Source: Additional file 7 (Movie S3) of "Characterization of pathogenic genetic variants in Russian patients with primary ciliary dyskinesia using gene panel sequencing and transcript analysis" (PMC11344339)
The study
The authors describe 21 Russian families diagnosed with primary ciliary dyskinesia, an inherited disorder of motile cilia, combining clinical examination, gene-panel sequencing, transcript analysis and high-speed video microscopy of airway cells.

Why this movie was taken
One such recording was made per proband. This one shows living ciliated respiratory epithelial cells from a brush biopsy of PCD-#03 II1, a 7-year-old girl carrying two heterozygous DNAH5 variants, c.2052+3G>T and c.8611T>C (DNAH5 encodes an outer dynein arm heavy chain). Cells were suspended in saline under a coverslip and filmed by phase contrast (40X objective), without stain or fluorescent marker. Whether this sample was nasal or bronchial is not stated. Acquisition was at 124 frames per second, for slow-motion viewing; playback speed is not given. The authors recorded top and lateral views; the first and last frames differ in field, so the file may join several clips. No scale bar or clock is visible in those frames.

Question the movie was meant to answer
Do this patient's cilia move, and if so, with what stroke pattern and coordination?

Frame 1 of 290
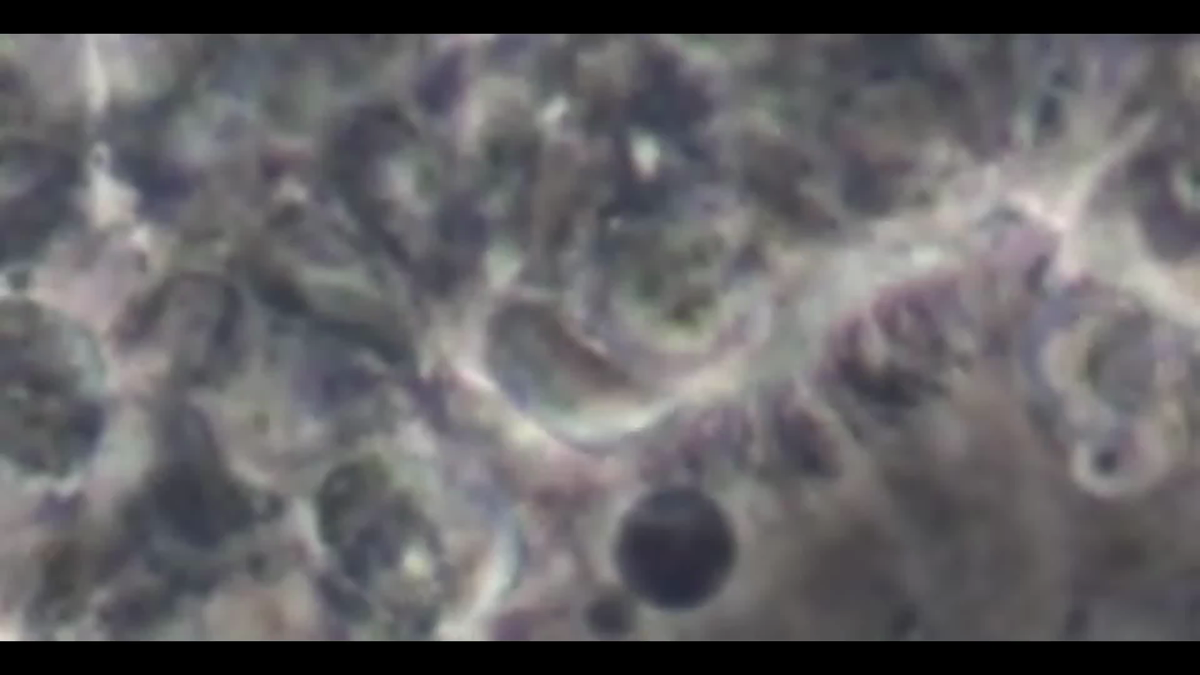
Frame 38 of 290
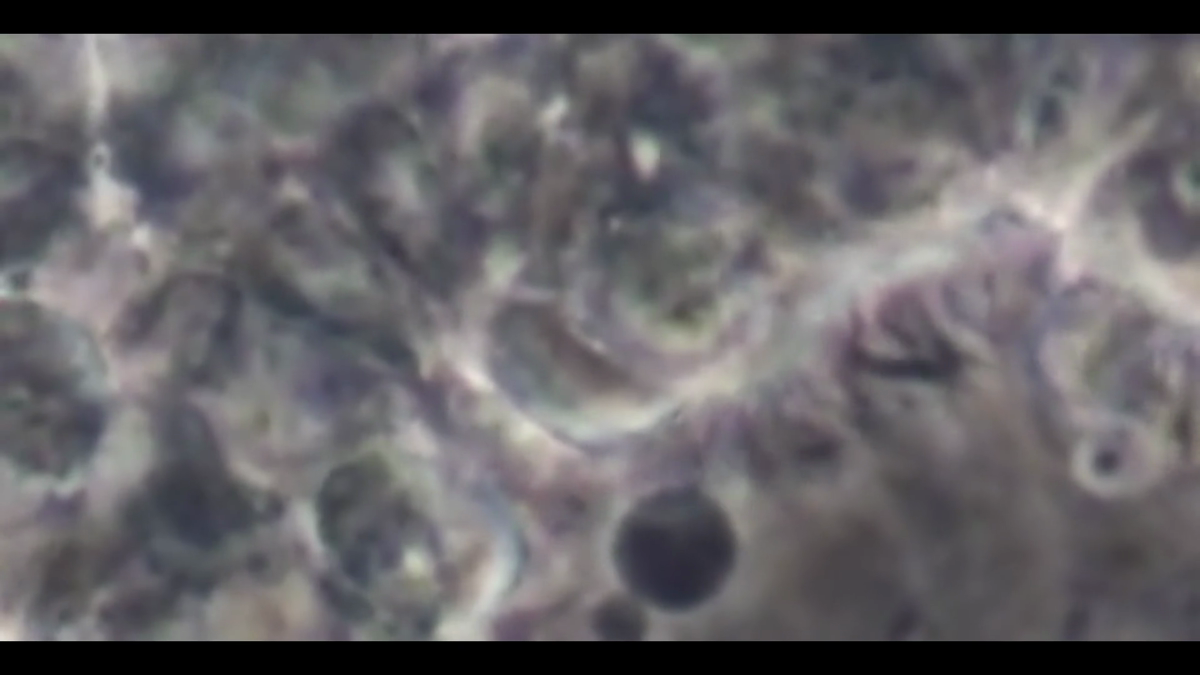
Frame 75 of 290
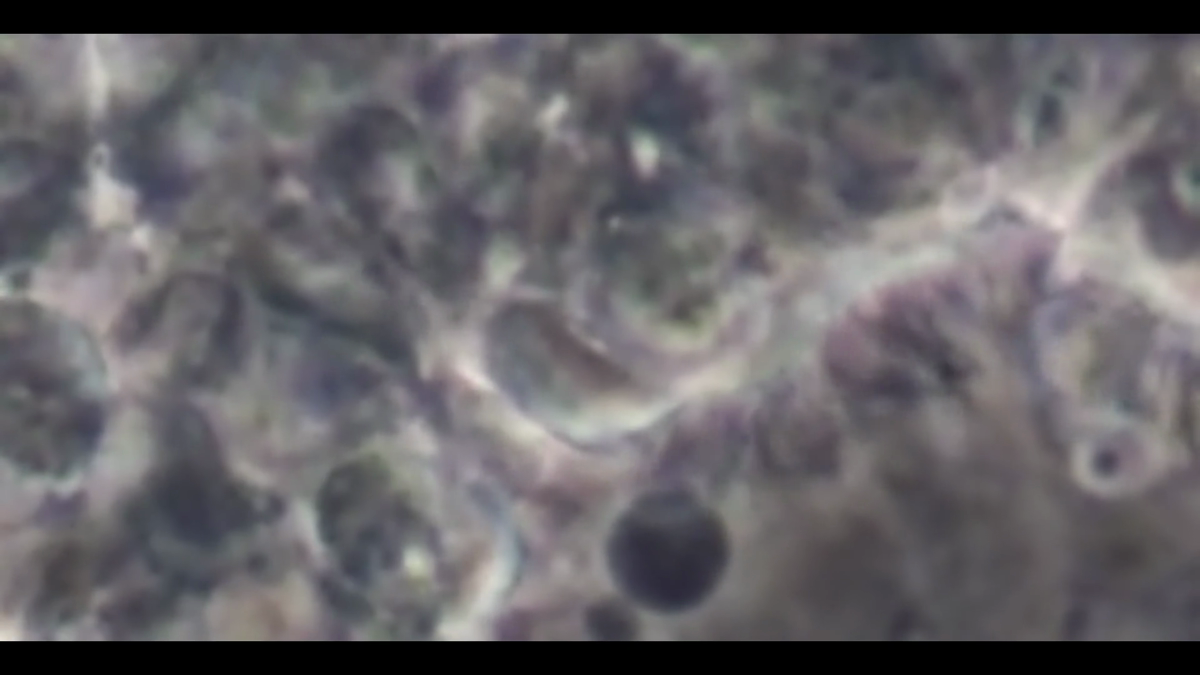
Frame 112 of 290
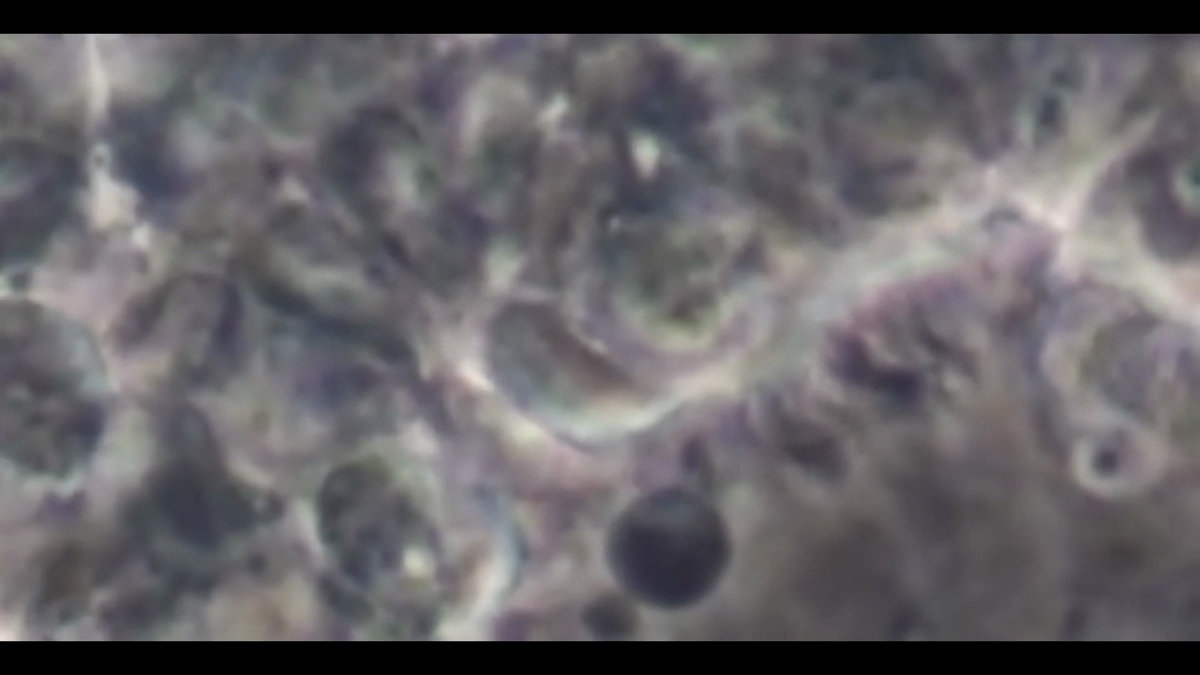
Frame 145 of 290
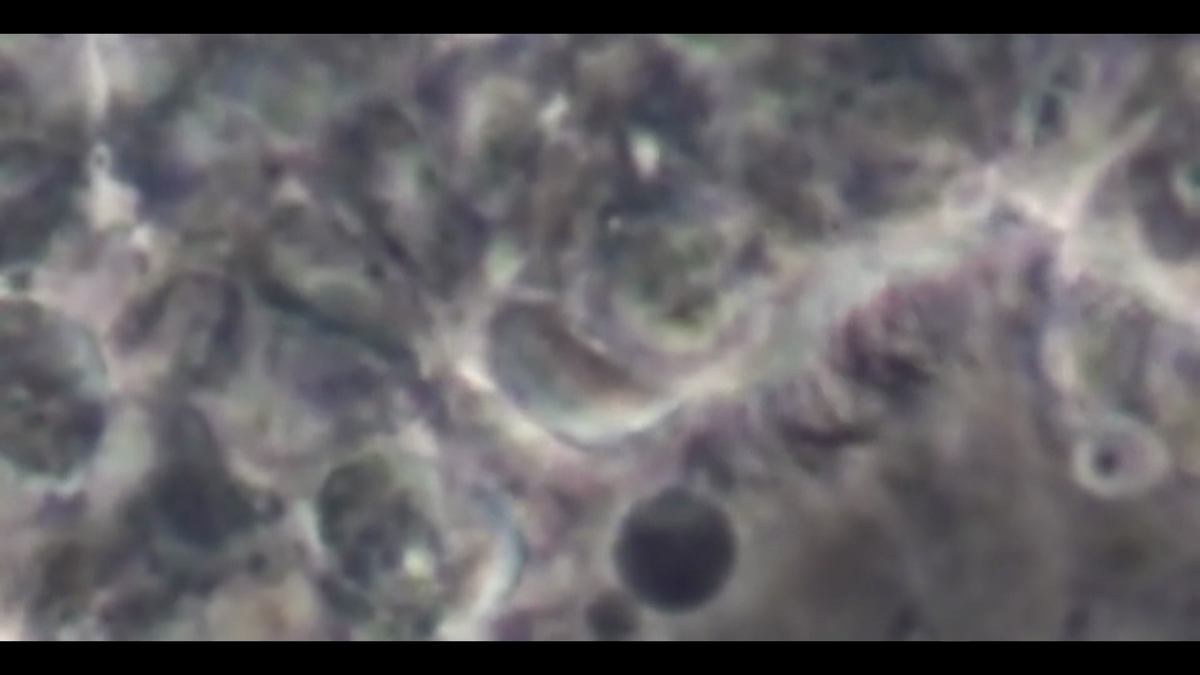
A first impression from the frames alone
Large rhythmic bends at a lowered rate in a patient with two DNAH5 variants. Seen: both best-seen tufts bend through large angles and repeat about every 20-21 frames, in two separate fields. Known: severe DNAH5 loss usually leaves human airway cilia immotile or barely flickering. In Chlamydomonas, loss of outer arms lowers beat frequency but still allows a recognisable waveform. Inference: slow beating with a preserved bend could mean these cilia keep some working outer arms, for example from partial normal splicing of c.2052+3G>T or a partly functional c.8611T>C protein. Alternatively, inner arms alone may drive more bending here than is usual for DNAH5 loss. Cell age, temperature and dropped frames could also lower the apparent rate.

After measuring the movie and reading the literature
Slow but rhythmic cilia with two DNAH5 variants
In both clips from one girl with two DNAH5 variants, airway cilia sweep widely and repeat at about 4.5-4.9 beats per second (if filmed at 124 frames per second), but a PCD patient with a different gene defect and normal-looking DNAH5 beats about as slowly, so the slow rate cannot be pinned on DNAH5.

What is not tested comes first: this patient has no reported electron microscopy, no transcript measured allele by allele, and no healthy cells filmed alongside, so the cause of the movement cannot be shown.

The movement itself is real in 2 of 2 clips from this one patient. Tufts sweep widely and repeat. In the second clip five of five spots repeat every 19-23 frames, with autocorrelation up to 0.92, and 56 of 100 blocks beat surrogates; in the first clip only two of five spots and 18 of 100 blocks do. The nearly still patient #02 also reaches 18 of 100, at the slow edge of the band and about a quarter of the amplitude, so clip 1 rests on amplitude as well as rhythm. 'Preserved waveform' is not supported: tufts hook and fall out of step, matching the authors' 'impaired mechanics of the stroke'.

The file has lost one source frame at every third or fourth step. Restoring them gives 4.5 and 4.9 Hz, if the source ran at 124 fps, instead of about 6 Hz. That is below healthy cells elsewhere, 10.1 Hz at 37 °C and 11.99 Hz at room temperature (the latter excluded values under 7 Hz). Yet the HYDIN patient #16, with seemingly normal DNAH5, gives 5.7 and 4.0 Hz. So slow beating is seen, but not assignable to outer-arm loss.

Why does this patient beat at all? Her cilia keep DNAH5 at the base, while #02, with two truncating variants, has none and is almost still. The pedigree shows a mother with the splice variant and without the missense one, so the two very probably sit on different alleles, leaving the missense allele as the simplest protein source. But only 2 of 3 DNAH5 patients with both staining and movie fit: #04 keeps basal DNAH5 and hardly moves. A published nonsense-plus-missense patient with proximal DNAH5 also had immotile cilia. I put residual DNAH5 at about even odds. A leaky splice variant is less likely: homozygous #06 beats, but #04 and #05 do not beat comparably.

Residual beating occurs in 30% of 83 filmed DNAH5 patients in a review, and the source paper reports both the abnormal beating and the mislocalised protein here. New are only the corrected frequency, the lost frames and the comparison. Transcript counts and DNAH5 staining in #06, outer-arm counts in #03, and timestamped films with healthy cells would decide.

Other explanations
(a) Handling (cooling, saline, cell age) contributes to the low rate: about 30%. For: #16 is equally slow. Against: healthy nasal cells filmed at room temperature average 11.99 Hz at 0 h, and rate rose, not fell, with storage; that study discarded readings below 7 Hz, which biases it upward. #16 is itself a PCD patient and not a control.
(b) Inner arms alone drive the bends: about 25%. For: #05 (splice plus nonsense) moves widely in one clip, and #04 shows basal DNAH5 is not sufficient. Against: #02 without DNAH5 is nearly still.
(c) Leaky c.2052+3G>T: about 10%. For: homozygous #06 beats at 5.5 and 3.3 Hz. Against: #04 and #05 carry the same allele without comparable rhythm; #06 transcripts were not reported in the text read.
(d) Lost frames create the slow rate: rejected. Restoring them lowers the rate from about 6 to 4.5-4.9 Hz. A wrong source frame rate remains possible.
(e) Drift or focus: unlikely; drift 0.4-1.5 half-resolution px, periodic signal on the ciliated border.
(b) and (c) compete with the best reading; (a) can coexist.

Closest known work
Nearest: PMC11874857 (opened), review of 323 DNAH5 patients: of 83 filmed, 25 (30%) had dyskinetic rather than immotile cilia, and it summarises earlier work linking retained proximal DNAH5 with beating. Same kind of finding. It did not find a significant difference in immotility between truncating and missense groups, and its own variants did not follow the earlier location rule. Left as new here: only corrected rates for this genotype, the dropped frames and the comparison between movies.
PMC13598022 (opened): nonsense plus uncertain variant, reduced DNAH5; mean 0.66 Hz, range 0-5.8, 62.5% immotile. Similar genotype class, much lower mean.
PMC12310455 (opened): nonsense plus missense, reduced proximal DNAH5 in some cells, immotile cilia. Counts against residual DNAH5 being enough.
PMC7545929 (opened): healthy children 10.1 Hz at 37 °C; cites 12.8 Hz for Europeans.
PMC8305583 (opened): healthy volunteers 11.99 Hz at 0 h, filmed at room temperature.
PMC10527713 and PMC3562218: found, not opened. PMC2718478 and PMC2662904: not in the open collection.

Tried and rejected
Duplicate-frame search: none here, 23 found in #05, so it works. Compression rhythm as sole cause of the jumps: disfavoured, because jump size matches a two-frame lag in both clips; this lag test was run on #03 only, while for #16 and #06 the correction rests on the matching rhythm. First load of all movies ran out of memory. Surrogate test across 11 clips: came out strong for clip 2 and #06b, but clip 1 equals #02 in block count, and #05b gives a spurious 18.7 Hz, so block count alone is a poor discriminator. Other17 rejected for drift. Search for c.8611T>C: no evident report in the titles and openings returned. Cooling as main cause of slow beating: lowered after a check.

